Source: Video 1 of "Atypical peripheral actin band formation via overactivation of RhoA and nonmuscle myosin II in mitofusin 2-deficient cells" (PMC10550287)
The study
The authors use mouse embryonic fibroblasts (MEFs) lacking one of the two mitofusins, MFN1 or MFN2 (proteins of the outer mitochondrial membrane), to ask whether these proteins have a role in cell shape, the cytoskeleton, spreading and migration.

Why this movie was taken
It is part of the first description of the cell lines, comparing spreading and random migration on a flat surface. Three panels, labelled in the frames: wt (left), Mfn1-/- (middle), Mfn2-/- (right). Cells were replated in fibrinogen-coated µ-slide wells; the caption says 15 min after plating. Transmitted light (described as phase contrast, 20x), no fluorescent marker; the coloured lines are tracks of individual cells, used to measure velocity. One image every 10 min; the printed clock (apparently h:min) runs from 00:00 to 18:00, although the caption says 16 h 40 min. The scale bar label in the last panel appears to read 60 µm; the caption gives 50 (unit misprinted as m), so the scale is uncertain.

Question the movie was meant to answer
How do cells of each genotype spread, what shapes do they take, and how do they move over time?

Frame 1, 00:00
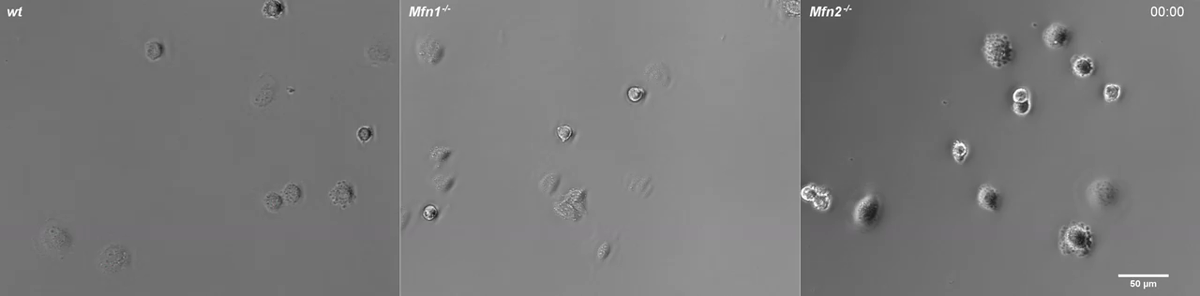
These fibroblasts have just been lifted off their old surface and must rebuild adhesion and polarity on fibrinogen. In fibroblasts generally, integrins bind the matrix, Rac and Arp2/3 drive actin outward into a lamellipodium, and RhoA and myosin II then pull on maturing focal adhesions. When one side comes to dominate protrusion and the other retracts, the cell elongates and crawls. MFN1 and MFN2 both fuse mitochondrial outer membranes; MFN2 has also been implicated in ER–mitochondria contact and calcium handling. Comparing the two knockouts therefore asks whether losing either protein alters spreading and movement, and whether they are interchangeable. Mitochondria, actin and adhesions are all unlabelled here, so shape and motion are the only readouts.

At this point all three populations are in early attachment. Most wild-type cells are still compact and round, though a few are already faint and low, suggesting thin, flattening bodies. Mfn1-/- cells are mixed: refractile spheres sit beside flat, sometimes elongated cells. Mfn2-/- cells are mostly rounded, and several have knobbly, high-contrast surfaces, probably blebs or membrane folds left from rounding. The blurred ones may be taller or not yet settled. Contrast and focus differ between panels, so no genotype difference can be claimed yet.

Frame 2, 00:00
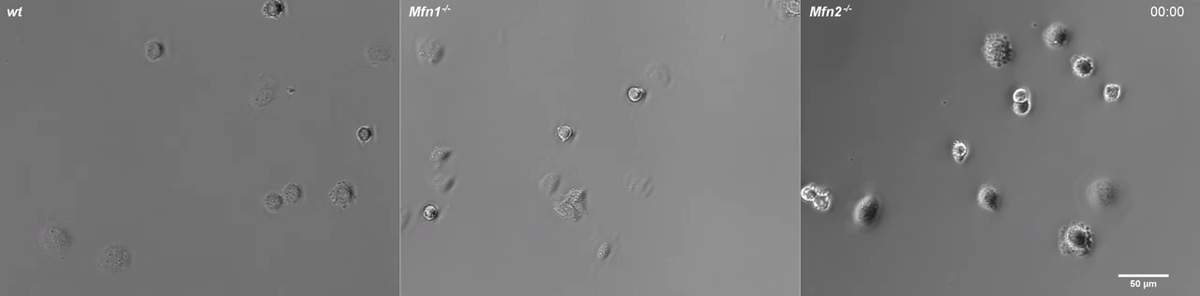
The cells of all three genotypes are in the same state as before. The clock still reads 00:00, and every wild-type, Mfn1-/- and Mfn2-/- cell keeps its position and outline, so this is the same time point shown again. The lack of change therefore says nothing about stalled spreading or slow movement in any line. The rounded, knobbly Mfn2-/- cells in particular cannot yet be called slow to spread, because no time has passed in which they could have flattened.

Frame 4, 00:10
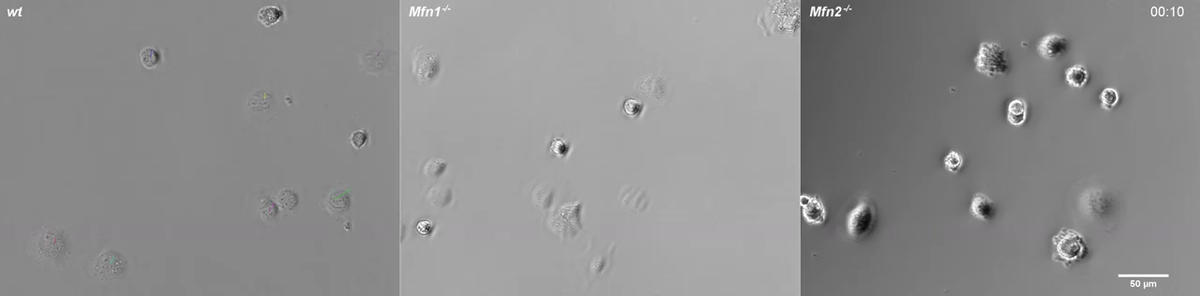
The fibroblasts have begun to spread within ten minutes, though unevenly. Several wild-type cells now have a paler, wider margin with less relief, as expected when a round body thins against fibrinogen; others stay compact. Among Mfn1-/- cells, the granular central cell has gained angular corners and the one below it has drawn out slender ends, while two neighbours near the panel's edge look broader. Local anchorage, with actin pushing out between attached points, probably makes these shapes, although slight refocusing could exaggerate the thinning.

Mfn2-/- cells mostly remain rounded and refractile. Their knobbly surfaces are not static: one small cell has gone from oval to rounder with its bumps rearranged, consistent with cortical blebbing or folding before firm spreading. One interval cannot establish a delay. Cells within each panel also shift together, roughly down and left, so this is mostly stage drift rather than crawling, and none shows clear migration yet.

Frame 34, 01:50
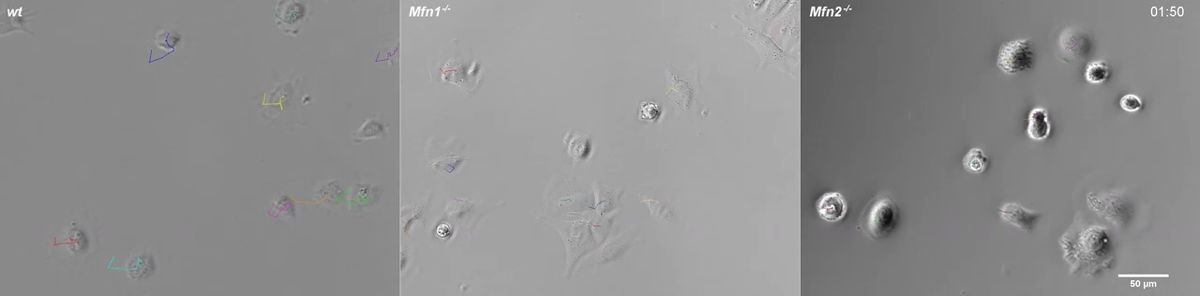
Adhesion and actin-driven spreading have pulled ahead in wild-type and Mfn1-/- cells, while many Mfn2-/- cells remain tall and rounded. Most wild-type cells, including several initially compact ones, are now low ovals with modest margins. The central Mfn1-/- group has spread furthest, forming thin angular sheets and long processes, probably where lamellipodia advanced between firm anchor points; a few neighbours stay refractile.

Mfn2-/- cells are not uniformly arrested: two near the lower edge gain broad or ragged skirts, and another turns angular from about an hour. The small cell beside the large oval one instead throws out a lobe, resorbs it into a crumpled surface and makes another on a different side. This suggests myosin pressure pushing membrane through weak cortex, although a loosely attached cell could also rotate. A slowed Mfn2-/- transition to spreading is plausible, but unequal attachment or viability could contribute. Similar wild-type track kinks mostly report stage shifts.

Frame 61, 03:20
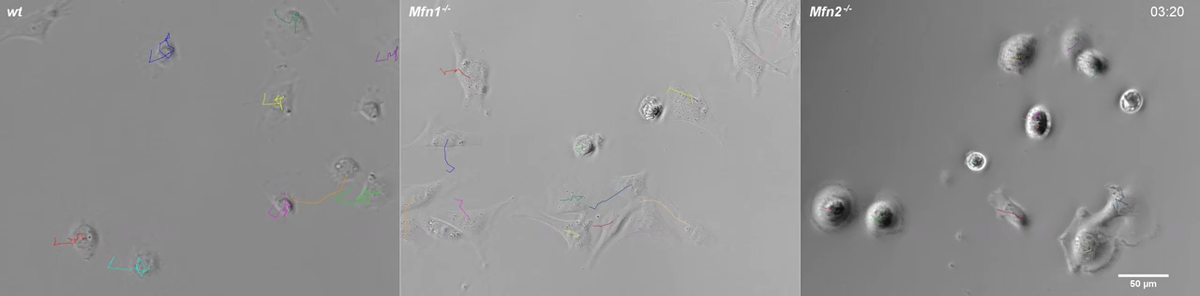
The Mfn2-/- cell beside the large oval one has switched from cortical blebbing to spreading. Its crumpled surface gives way to a smoother dome between about 02:00 and 02:20, and a thin skirt then widens around most of its edge. This suggests adhesion has finally engaged and actin is pushing outward without a chosen front. Its recovery argues against lost viability for this cell. The lower Mfn2-/- cell also fills its ragged skirt into a broad lamella, while several neighbours remain compact, among them two touching round cells whose outlines merge into one oval by 02:20. Entry into spreading therefore looks delayed and staggered rather than blocked.

Mfn1-/- cells have moved on to polarity: many elongate, and the central group's tracks fan out as individuals crawl apart, although two cells stay rounded. Wild-type cells mostly remain low ovals with little net travel. One near the panel's edge cannot hold its spread shape: it rounds at 02:10, flattens, rounds again at 02:30 and 02:50, and is partly flat by 03:20 without dividing, probably because its adhesions are weak and keep failing.

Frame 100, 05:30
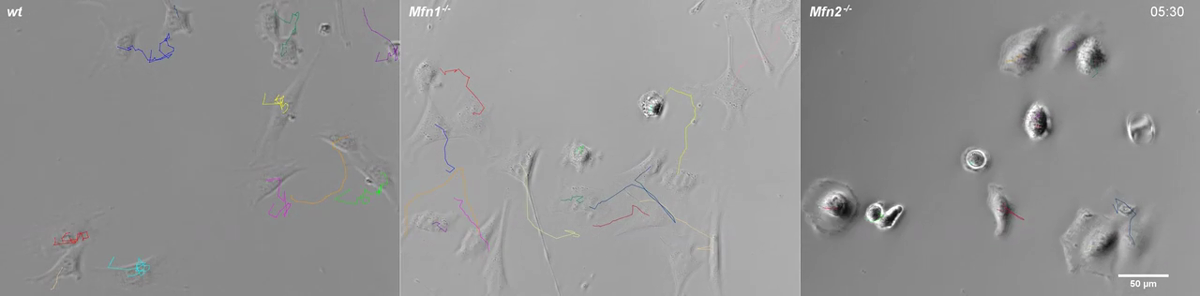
Wild-type cells have now broken their symmetry. Several ovals draw into spindles from about 04:20, consistent with contractility and traction concentrating along one axis, though most still travel little. One upper wild-type cell rounds by 04:20, becomes two spheres by 04:40, and its daughters re-spread by 05:30. The unstable cell near the edge instead lets go: at 03:40 it is a sphere about 40 µm from its place and by 03:50 it has left the field, so wild-type cells can also fail to adhere. An Mfn1-/- cell shows paired spheres at 03:40, and its daughters soon flatten and move apart. Mitosis and re-adhesion therefore work in that line, which keeps crawling as elongated cells with lengthening tracks.

Mfn2-/- cells extend without committing to a front. In the isolated pair, the larger cell pushes a ruffled lamella out nearly evenly until about 04:20, then its body gathers centrally over a thin skirt, leaving a fried-egg shape. Its neighbour loses its skirt and becomes two refractile lobes between 05:10 and 05:30, which could be division or detachment with fragmentation; re-spreading would favour division. Another Mfn2-/- cell does elongate, so polarisation is not abolished. One small cell never spreads: it pales, swells from about 20 µm across to 26 by 38 µm by 04:50 and looks hollow, so it is probably dying.

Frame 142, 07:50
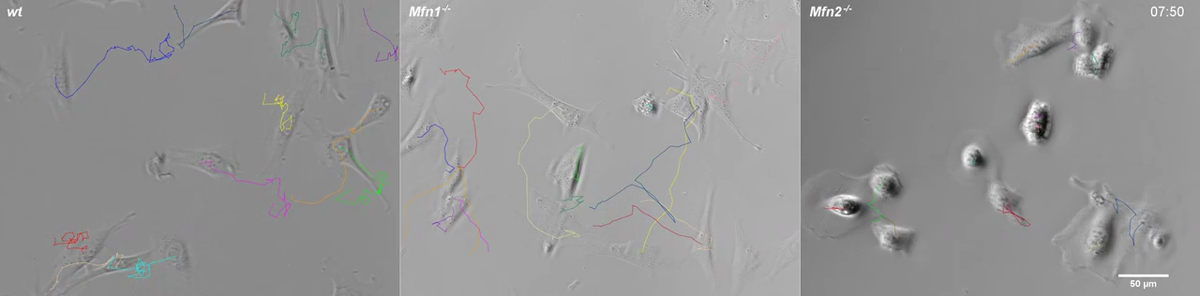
The twin Mfn2-/- lobes were daughters of a division: by 05:50 both are flattening, and by 07:50 they have ruffled margins and have separated. A second Mfn2-/- cell, near the top, rounds at 06:40, is two spheres by 07:00 and starts to re-spread by 07:50. Loss of MFN2 therefore does not block mitosis or re-adhesion. What remains weak is polarity. The isolated round cell drops into a dome with a thin, nearly circular skirt by 06:10 and then barely travels, and the fried-egg cell keeps its compact body within a broad lamella. Protrusion probably proceeds all round without enough retraction on one side to pick a rear, although one upper cell does elongate. The swollen, hollow cell drifts loose by 06:30, and a small round body, probably its remains, lodges on the lower group.

Wild-type cells now convert their spindles into travel. The upper daughters elongate but stay about 35–40 µm apart. The wider separation is between two unrelated cells: one enters from outside the field, passes close to an early-tracked cell at about 05:50, and the two crawl away in opposite directions, from about 60 to 180 µm apart. Among Mfn1-/- cells, one compact cell divides, smooth at 06:10 and two spheres by 06:30; one daughter flattens by 07:30 and the other stays compact. Another late compact cell becomes a spindle by 07:00, while polarised neighbours keep migrating.

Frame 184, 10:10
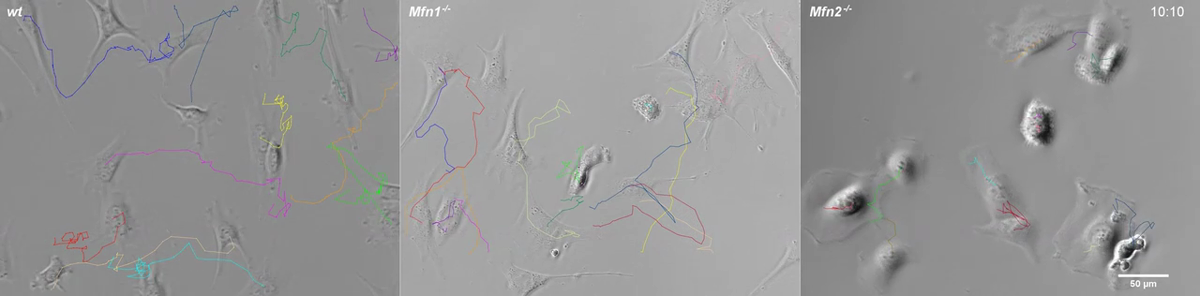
Symmetry breaking now reaches an Mfn2-/- cell that had seemed stuck. The isolated dome thins from about 08:30, and by 09:00 its body stretches toward the neighbouring cell. By 10:10 it has moved that way as an elongated cell, leaving a thin lamella behind. Its near-circular skirt was therefore a prolonged stage, not an endpoint. The division daughters do the reverse: their angular, ruffled margins smooth by about 09:00 into domes over broad, thin skirts, and they separate only slowly. Without MFN2, coupling of protrusion to rear retraction probably becomes unreliable rather than lost. The touching pair still has not spread. Between 09:50 and 10:10 the flatter cell of the lower group contracts into a bubbly, lobed body, which could be violent blebbing, division or death.

Wild-type cells disperse, and their lower cluster fans out along lengthening tracks. The late Mfn1-/- spindle divides: it rounds at 08:50, is two joined spheres at 09:10, and the daughters flatten by 09:40 and pull apart, joined by a narrowing waist, by 10:10. Crawling in this line therefore resumes soon after mitosis. Two long-tracked Mfn1-/- neighbours reverse direction, so front and rear can be reassigned.

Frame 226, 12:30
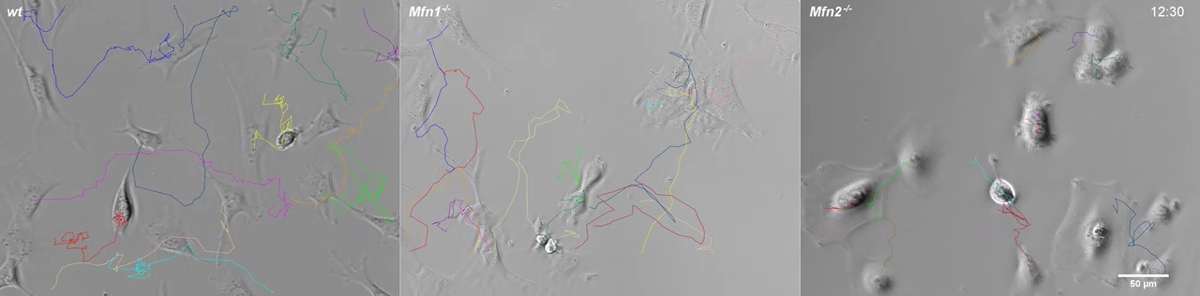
The bubbly Mfn2-/- body was probably dividing rather than dying: it lengthens into lobes by 10:30, and two bodies bubble, flatten and move apart as separate cells by 11:40. Vigorous blebbing would fit high cortical tension during cytokinesis and re-adhesion. Its broadly spread neighbour remains active without travelling. A granular clump at its margin moves to the cell body between 09:40 and 10:40 at about 0.4 µm/min, and a second particle follows by 11:40 at about 0.2 µm/min, while the outer margin barely shifts. The clump drifted in from the medium before 01:00, so it rides on the cell surface. Rearward actin flow probably carries it, since these rates lie within the 0.05–2.5 µm/min measured behind the lamellipodium in other cells (PMC2535565); protrusion may be balanced by flow instead of becoming movement. The overlapping elongated pair parts: one cell moves away, and the other becomes a smooth sphere by 12:30, possibly entering mitosis. The compact pair still has not spread.

A wild-type cell rounds at 10:20, is two spheres by 10:50, and its daughters re-spread and disperse. Mfn1-/- cells divide at 11:10 and 12:30, and the former spindle's daughters are separate by 10:40. The Mfn1-/- daughter that had stayed compact flattens abruptly between 11:40 and 12:00, once a neighbour reaches it, so long compactness is not confined to Mfn2-/- cells.

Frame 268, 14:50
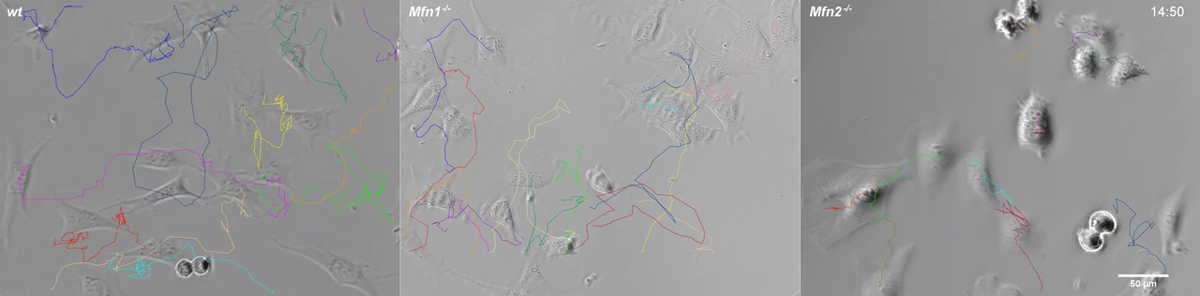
Division now repeatedly resets shape in the Mfn2-/- cells. The smooth sphere was indeed mitotic: still tethered by a thin process at 12:50, it is two ragged-edged cells by 13:10. The upper daughter flattens and elongates toward the tether's former end, so retained adhesive fibres may have guided its re-spreading, as they do in other cultured cells (PMC7614879). The broadly spread cell that had barely travelled starts losing its lamella by 14:00, leaving angular, anchored edges, rounds up by 14:40 and is two refractile spheres by 14:50. The flat upper cell rounds from 14:00 and is lobed by 14:40, probably also dividing. Broad spreading is therefore reversible, and the daughter shows that elongation can follow quickly. The touching pair remains compact with short spikes, so response differs between cells.

Two wild-type cells also divide, by 13:00 and by 14:50, while others form long spindles. The lobed Mfn1-/- cell of 12:30 gives two daughters that are flat by 13:00; another cell migrates in a broad arc, although a daughter of the former spindle becomes compact at 13:30 and mostly stays so. Division interrupts crawling, so individual tracks mix motility with mitotic pauses.

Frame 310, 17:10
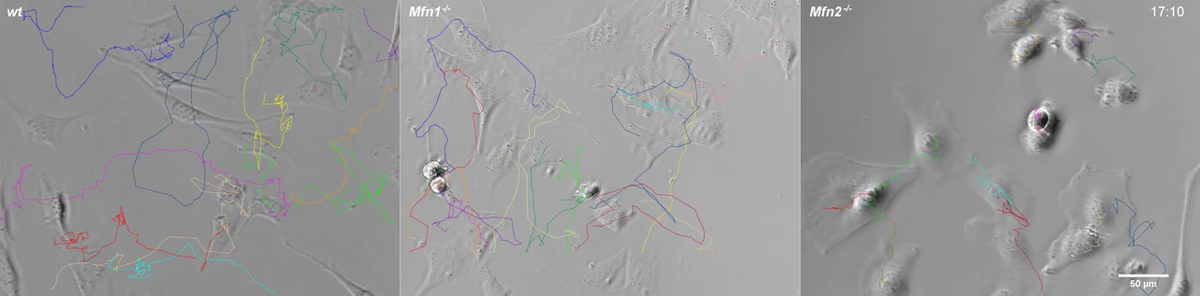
Mitosis and re-adhesion now dominate the Mfn2-/- cells. Even the compact touching pair takes part: its lower cell becomes a smooth sphere by 15:10 and two by 15:30, while its spiky partner keeps its shape. The daughters flatten only partly, and from 17:00 a new smooth sphere sits at the spiky cell's position, probably that cell entering mitosis. Persistent compactness therefore does not mean loss of viability or arrest.

What follows division varies. The lower pair of daughters loses its refractility by 15:30 and pushes out a broad, scalloped lamella from 16:00 with little travel, though one of them tapers to a point by 17:10. An upper cell that divides at 15:30 yields a daughter with a tapering tail by 16:40. Without MFN2, spreading probably remains possible but choosing a front stays unreliable.

Wild-type daughters flatten by 15:10, and neighbours form long spindles. Mfn1-/- cells also divide, with pairs at 16:00, 16:40 and 17:10; the first two pairs are flat within about 40 minutes, while others elongate and keep crawling. Frequent division is thus common to the lines, and what differs is how the cells spread and polarise afterwards.

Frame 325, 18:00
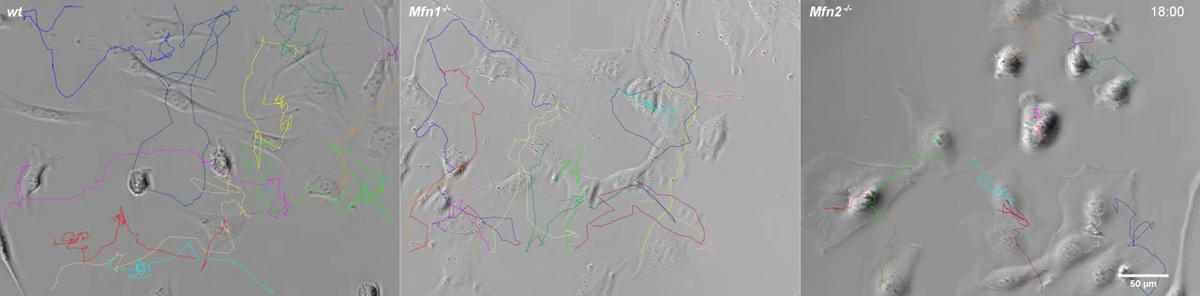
Mfn2-/- cells end the recording still switching between extension and collapse. The upper cell stretches into a smooth, elongated body at 17:20, contracts to a compact mass by 17:30, then pushes out small lobes without spreading. Its neighbour likewise extends and then shortens by 17:40, so myosin contraction probably outpaces adhesion. The sphere in the compact group shrinks from about 19 to 14 µm across between 17:10 and 17:20, to a bit less than half its volume, and flattens into the group by 17:30. That fits one daughter of a division whose partner is hidden among the stacked cells, but a large bleb or temporary rounding would look similar. The group gains a ragged skirt by 17:50 and a rounded lobe at 18:00. Elongation is not lost, since an elongated cell emerges from the lower, broadly spread group.

The last Mfn1-/- mitotic pair flattens within about 20 minutes, and the lower region forms long processes by 18:00. Many wild-type cells remain spindles. Two overlapping ones vanish between 17:50 and 18:00, and a rounded body appears about 50 µm from where they lay, so sudden detachment is more likely than mitosis. Overall, MFN2 loss most visibly disturbs sustained spreading and polarity, but the movie cannot identify the mechanism.

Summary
Fibroblasts spread when integrin adhesion lets actin push the edge outward, and they travel once actomyosin retracts one side and sets a rear; these molecules are unlabelled here. All three populations began mostly compact at 00:00. By 01:50 most wild-type cells were low ovals, the central Mfn1-/- group formed thin angular sheets, and many Mfn2-/- cells stayed tall. Mfn1-/- cells polarised by about 03:20 and crawled apart. Wild-type ovals became spindles from about 04:20 and were dispersing by 07:50. Mfn2-/- cells entered spreading late and unevenly: some blebbed first, then formed near-circular skirts or fried-egg shapes that moved little, and one swelled and was probably lost. These states were reversible: a dome elongated and moved by 10:10, and the broadly spread cell rounded and divided by 14:50. All three lines divided repeatedly and re-spread, so losing either mitofusin blocks neither process. At 18:00 wild-type and Mfn1-/- cells were largely spread or elongated, whereas Mfn2-/- cells mixed compact bodies, broad lamellae and a few elongated cells.

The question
The movie answers partly. Wild-type cells spread into ovals, then mostly spindles, and disperse (01:50, 07:50, 12:30). Mfn1-/- cells spread at least as readily, elongate and travel far, with some reversals and a few cells that stay compact for hours. Mfn2-/- cells spread later, favour rounded or broad shapes with weak front–rear polarity, and mostly have short tracks (07:50, 12:30, 18:00). The two mitofusins therefore do not look interchangeable for shape and movement. Delayed spreading is clearest at 01:50; the drawn tracks, 11 to 14 per panel, are roughly two- to fourfold longer on average in the other two lines than in Mfn2-/- cells. One field per line, different starting states, stage drift, divisions and tracks of unequal duration limit the comparison. Without rescue in this movie, causation stays open, but another movie of the study shows long tracks when Mfn2-/- cells regain MFN2 and mostly short ones with MFN1. Mechanism remains open.

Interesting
1. An Mfn2-/- cell blebbed repeatedly, then became a smooth dome and spread within about 80 minutes (02:00–03:20). Cortical tension may outcompete early adhesion until a threshold is crossed. The sequence is clear, the cause a guess. Image myosin light chain and paxillin, and test whether mild ROCK inhibition advances spreading.

2. On the broadly spread Mfn2-/- cell, a clump captured from the medium and then a second particle moved to the cell body at about 0.4 and 0.2 µm/min while the margin barely shifted (09:40–11:40). Retrograde actin flow may cancel protrusion, leaving the cell in place. An outside origin makes vesicle transport unlikely for the clump, but this is one cell with no matching measurement in wild type. Measure LifeAct speckle flow alongside adhesion turnover in all genotypes.

3. Mfn2-/- daughters varied: some re-spread as broad lamellae, while one elongated toward its former tether (from 13:10), perhaps guided by retained adhesive fibres. An Mfn1-/- mitotic cell was tethered too (16:20). The difference is visible; guidance is speculative here. Label integrins through mitosis, cut the fibres by laser, and compare many daughters of all genotypes on micropatterns.

